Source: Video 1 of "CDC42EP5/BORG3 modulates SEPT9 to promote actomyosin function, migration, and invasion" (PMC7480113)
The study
The authors alter the levels of Borg proteins, which bind septins and regulate their function, in cancer cells. They examine cell shape, the actin and myosin cytoskeleton, migration and invasion in culture and in mice. One of these proteins is Cdc42ep5.

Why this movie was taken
It is one of a pair of intravital movies. Mouse melanoma cells (690.cl2) with Cdc42ep5 knocked out by CRISPR were given the protein back as a GFP fusion (GFP-Cdc42ep5, green); the partner movie shows knockout cells with GFP alone. Cells were injected under the skin of nude mice, and the exposed tumour was imaged under anaesthesia by two-photon microscopy. Magenta is the second harmonic signal of collagen fibres. Left: whole field with two boxed areas. Middle: magnifications of the boxes. Right: still motion maps of the same areas, overlaying different time points in blue, green and red; separate colours mean movement, white means no movement. The caption gives one image every 14 min for 2 h 45 min; no clock is printed. Scale bar 100 µm.

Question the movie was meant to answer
Do tumour cells carrying the restored protein move within the living tumour, and if so, how, and with what shape?

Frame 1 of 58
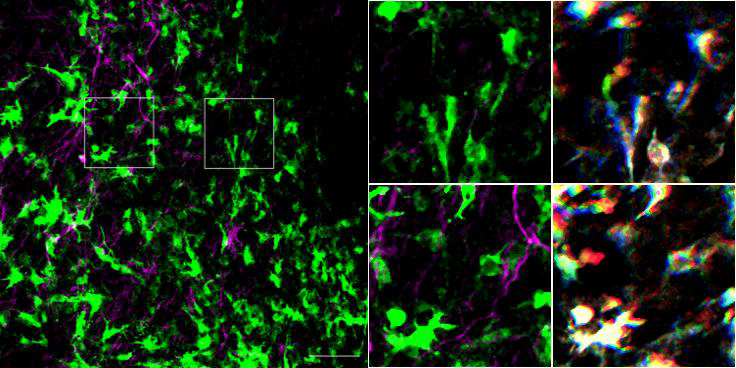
Melanoma cells are sitting in a living tumour, threaded through a sparse collagen network, and every visible tumour cell is one that carries GFP-Cdc42ep5. Cdc42ep5 is a Borg protein. From other work, Borgs bind septins through a conserved domain, and Cdc42ep5 itself can bundle septin filaments (PMC5134998), which can brace and crosslink actin and myosin. In melanoma, strong cortical actomyosin contraction supports rounded, amoeboid movement (PMC6370915), whereas protrusion driven by actin polymerisation gives elongated cells. The experiment asks whether knockout cells given the protein back can move in tissue, and in which of these modes.

The population starts out mixed in shape. In the magnified areas, some cells are compact and rounded, a pair are drawn into tapering spindles, and one is broad with many pointed arms. The left spindle is beaded along its upper part, so it may be one constricted cell or several end to end. Another cell, about 20 µm long, extends a thin process along a thick collagen strand and has a dim centre, probably the nucleus excluding the fusion protein. Brightness varies greatly between cells, which may reflect expression level or depth; septin filaments cannot be resolved at this scale. Dark gaps probably hold unlabelled host cells, matrix or vessels.

A single frame cannot show migration. The motion maps, built from several time points, suggest that some cells shift while the many-armed cell largely stays put, but tissue deformation would also separate the time points.

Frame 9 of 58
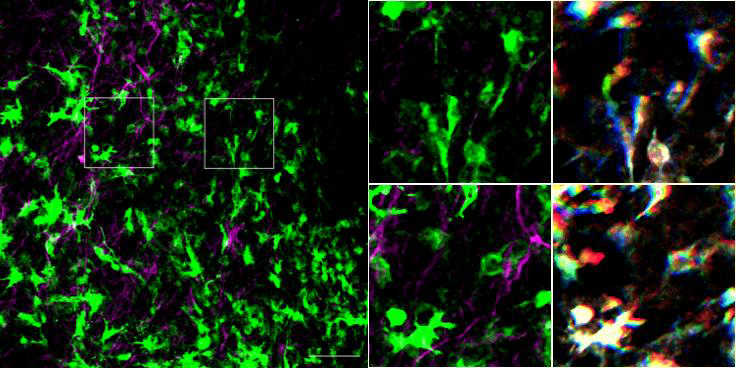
Over this first interval, probably one or two 14-minute steps, the melanoma cells adjust their shape more than their position. In the upper magnified area, the round cell below and beside the spindles thins its pointed upper process: the stalk dims along its length but remains faintly visible, and the body stays in place. Partial retraction could do this, as could the thin stalk dipping below the optical section; neither needs a rise in cortical tension, and myosin is not visible here. The neighbouring spindles keep their tapered form.

The tissue itself is also beginning to deform. Cells at the top of the upper area shift about 3 µm toward the sparsely labelled side of the field, while the round cell lower down does not. In the lower area, the cell beside the thick collagen strand moves roughly 2 µm together with the strand, so it is being carried with its matrix rather than crawling. Its GFP-Cdc42ep5 rim stands out sharply around a dim centre. The many-armed cell and its round neighbour hold their places. Faint collagen segments appear and fade nearby, so the plane probably shifted slightly in depth too. Sustained migration is not yet evident.

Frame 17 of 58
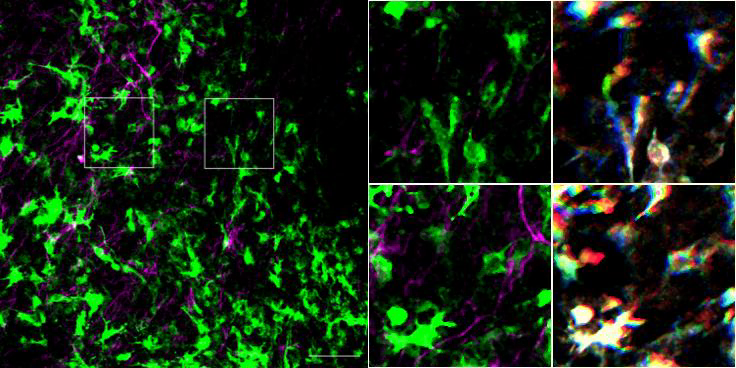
The melanoma cells are still reshaping in place, without clear translocation over the next one or two time points. The round cell beside the spindles again carries a bright, pointed upper process while its body stays put, so the stalk either regrew or came back into the optical section. The spindle pair keeps its lower tapered ends anchored. The beads along the left spindle now merge into a smoother outline, which could reflect flow of cytoplasm along one confined cell or close contact between two cells end to end; its upper tip advances only 1-2 µm. The right spindle looks slimmer.

The cell beside thick collagen becomes more angular but keeps its dim centre, and it moves a further 2-3 µm with the strand, so the matrix is still carrying it. Near that area's edge, the long arm of the hooked cell breaks into separate pieces, the outermost a small bright lobe. The arm may be narrowing between swellings, or parts of it may have left the plane. New collagen segments near the spindles suggest that the plane shifted, so some of these shape changes may be different slices through the same cells. The many-armed cell remains nearly stationary.

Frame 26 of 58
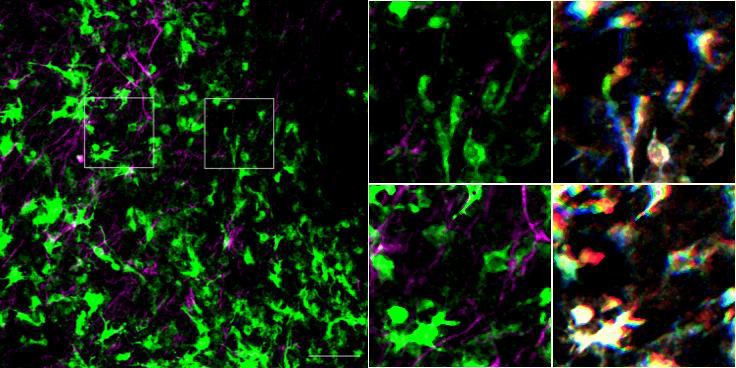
A melanoma cell appears to be migrating at last: a curved, elongated cell about 32 µm long now lies beyond the upper end of the left spindle, where there was only dark space, while that spindle has lost its upper portion. The new cell's rear lies just where the spindle's tip was, which suggests that the left spindle was at least two cells end to end and the upper one has moved off. If that tip was its front, it advanced roughly 19 µm in one or two 14-minute steps. This is mostly along the cell's own axis, whereas the tissue drifts sideways by only 1-2 µm here. Entry from another depth remains possible, and the motion map cannot exclude it because it appears to be made from these same images.

The cell's thick front and dimmer, narrower rear suggest that it squeezes forward while pulling its rear along. Actomyosin contraction could drive this, but is not visible.

The remaining spindles stay anchored below, and the round cell keeps its pointed process. The cell beside thick collagen keeps its dim centre and its place relative to the strand, so motility varies between neighbours that all express GFP-Cdc42ep5. At the end of the broken arm in the lower area, the small lobe has roughly doubled in area.

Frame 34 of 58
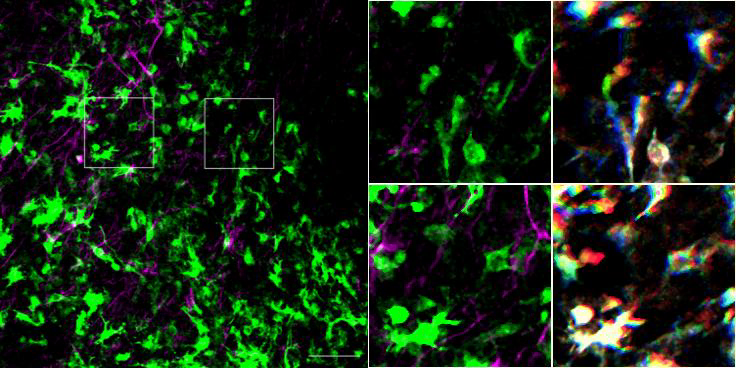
The curved melanoma cell keeps migrating, and its advance now looks like genuine translocation. Its front moves roughly 9 µm farther from the spindles and turns slightly, while its rear moves about 14 µm, so the cell shortens from about 32 to 24 µm and forms two lobes joined by a waist. Its visible area stays near 160 µm², as expected if the same cell is moving rather than a different slice entering from another depth. The waist suggests a deformable body squeezing through a gap. Rear contraction by actomyosin would fit, but neither myosin nor septins can be seen.

In the lower area, the compact cell at the edge near the collagen now forms an arch with a second lobe about 13 µm away. It is probably shifting its body there, although a neighbour coming into the section could look similar. The lobe at the end of the broken arm also keeps growing and brightening, now about 60 µm².

The round cell keeps its pointed process, and the many-armed cell stays anchored. Here the moving cells are compact or short and lobed, without many long arms.

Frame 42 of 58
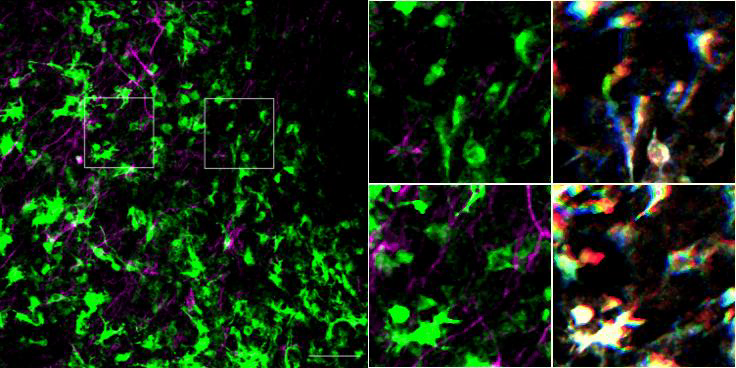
The migrating melanoma cell is slowing. Its centre advances about 6 µm, half the previous 12 µm, and about 1 µm of that is sideways tissue drift. Its two lobes have merged into one thicker body, with a small blunt knob at the leading end and a narrower rear, but its length is almost unchanged at about 23 µm. Cytoplasm moving forward through the waist would explain the filling, perhaps pushed by rear contraction, though actomyosin is not visible.

Beside the collagen in the lower area, the second lobe becomes larger and its front moves about 5 µm outward, while the original body dims. The cell may be transferring its contents into a blunt, rounded front, but a separate neighbour moving away would look much the same.

Nearby, the lobe on the former broken arm is now about 75 µm² and visibly tethered by a thin process. A cell may be emptying itself through a narrow neck into a rounded end, or more of it may be entering the plane.

The hooked cell in the upper area loses the middle of its curved tail, but the tail's end still glows beside a collagen fibre, so that stretch probably left focus rather than retracting. The many-armed cell and the cell beside thick collagen keep their places in the matrix, so motility remains uneven among cells expressing GFP-Cdc42ep5.

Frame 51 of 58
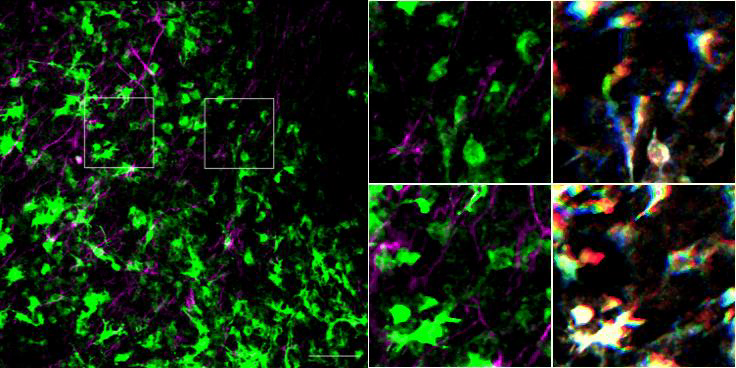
The migrating melanoma cell has almost stopped: it stays compact, and its centre moves only about 3 µm farther, of which about 1 µm is drift of the surrounding tissue. Its steps have therefore fallen from about 12 to 6 to 3 µm. This fits a fast squeeze followed by a slow phase, perhaps while the cell rebuilds contraction or meets a tighter gap, but one slowdown does not establish a repeating cycle.

In the lower area, the lobe beside the collagen becomes a blunt two-lobed cell, its front advancing about 5-6 µm while its rear barely moves. The dim body behind it persists instead of emptying, so transfer of one cell's contents looks less likely than two neighbours, one moving away. Its rounded front, without long arms, resembles amoeboid movement. The tethered lobe nearby continues to swell, to nearly 90 µm², with its thin process still trailing behind.

The round cell looks fuller with a shorter process, and the spindles look dimmer and patchier. New collagen branches in both areas suggest a depth shift, so I would not read these as contraction or retraction. The many-armed cell moves little. The cell beside thick collagen has been carried roughly 11 µm since the start, together with its strand, so it holds its place in the matrix although not in the field.

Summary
Melanoma cells carrying GFP-Cdc42ep5 occupy a collagen-threaded tumour in mixed shapes: rounded, spindle-like and many-armed. From other work, Borg proteins organise septins (PMC5134998), which can support actomyosin; here only the fusion protein and collagen are visible. The file holds just seven different images. Spread over the stated 2 h 45 min they are about 28 min apart, which I use here; if they are consecutive 14-min images, these times halve.

Up to about 55 min (frame 17), cells mainly change outline, partly because the plane shifts in depth. By about 80 min (frame 26), a curved cell has separated from the upper end of the left spindle. By about 110 min (frame 34) it has shortened into two lobes joined by a waist; by about 140 min (frame 42) the lobes have merged; by about 165 min (frame 51) it has nearly stopped. Its centre travels roughly 20 µm between frames 26 and 51, in steps of about 12, 6 and 3 µm. In the lower area, a blunt, lobed cell shifts outward from frame 34, probably leaving a neighbour behind, and from frame 17 a rounded lobe at the end of a thin process swells about fourfold. The round cell with a thin process stays in place. The many-armed cell moves little, and the cell beside thick collagen is carried along with its strand.

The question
Partly answered. Some cells with the restored protein do move: the curved cell travels through frames 26, 34, 42 and 51, and the lobed cell in the lower area in frames 34–51, both farther than the tissue around them. They appear to move individually, reshaping as they go, with compact or short, lobed bodies and few long arms. This resembles rounded, amoeboid movement, although the first cell starts elongated. Many neighbours stay put in the matrix, so motility is uneven. Coloured fringes in the motion maps overstate movement, because much of this tissue shears. The partner movie with GFP alone drifts far less, so the two sets of maps cannot be compared without correcting for this. The movie alone cannot show that Cdc42ep5 causes movement; that needs drift-corrected tracks in both movies and counts across tumours. Actomyosin and septins are not visible, so the mechanism remains inferred.

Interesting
1. Cells toward the top of the upper area shift up to about 14 µm toward the sparsely labelled side, the spindle below them about 7 µm, and the round cell hardly at all. Collagen in both areas also shifts in that direction, and one cell moves with its strand. Local tissue shear therefore explains most of this, rather than shared guidance. Confidence is high for shear, low on its cause (breathing, pressure or relaxation of the exposed tumour). Tracking host cells and collagen in three dimensions would test this.

2. The migrating cell shortens, forms a waist, fills out and then slows. It may be pushing its nucleus through a gap and pausing afterwards. Confidence is low, with one cell and coarse sampling. Faster imaging with nuclear and myosin reporters, with and without myosin inhibition, would test this.

3. The bright many-armed cell stays nearly put while dimmer cells move, so a strong GFP-Cdc42ep5 signal does not guarantee motility. Attachment to matrix, cell state or excess protein could explain this. Confidence is high that it moves little, low on why, since brightness also depends on depth. Tracking many cells against depth-corrected expression, with a second reference fluorophore, would test it.

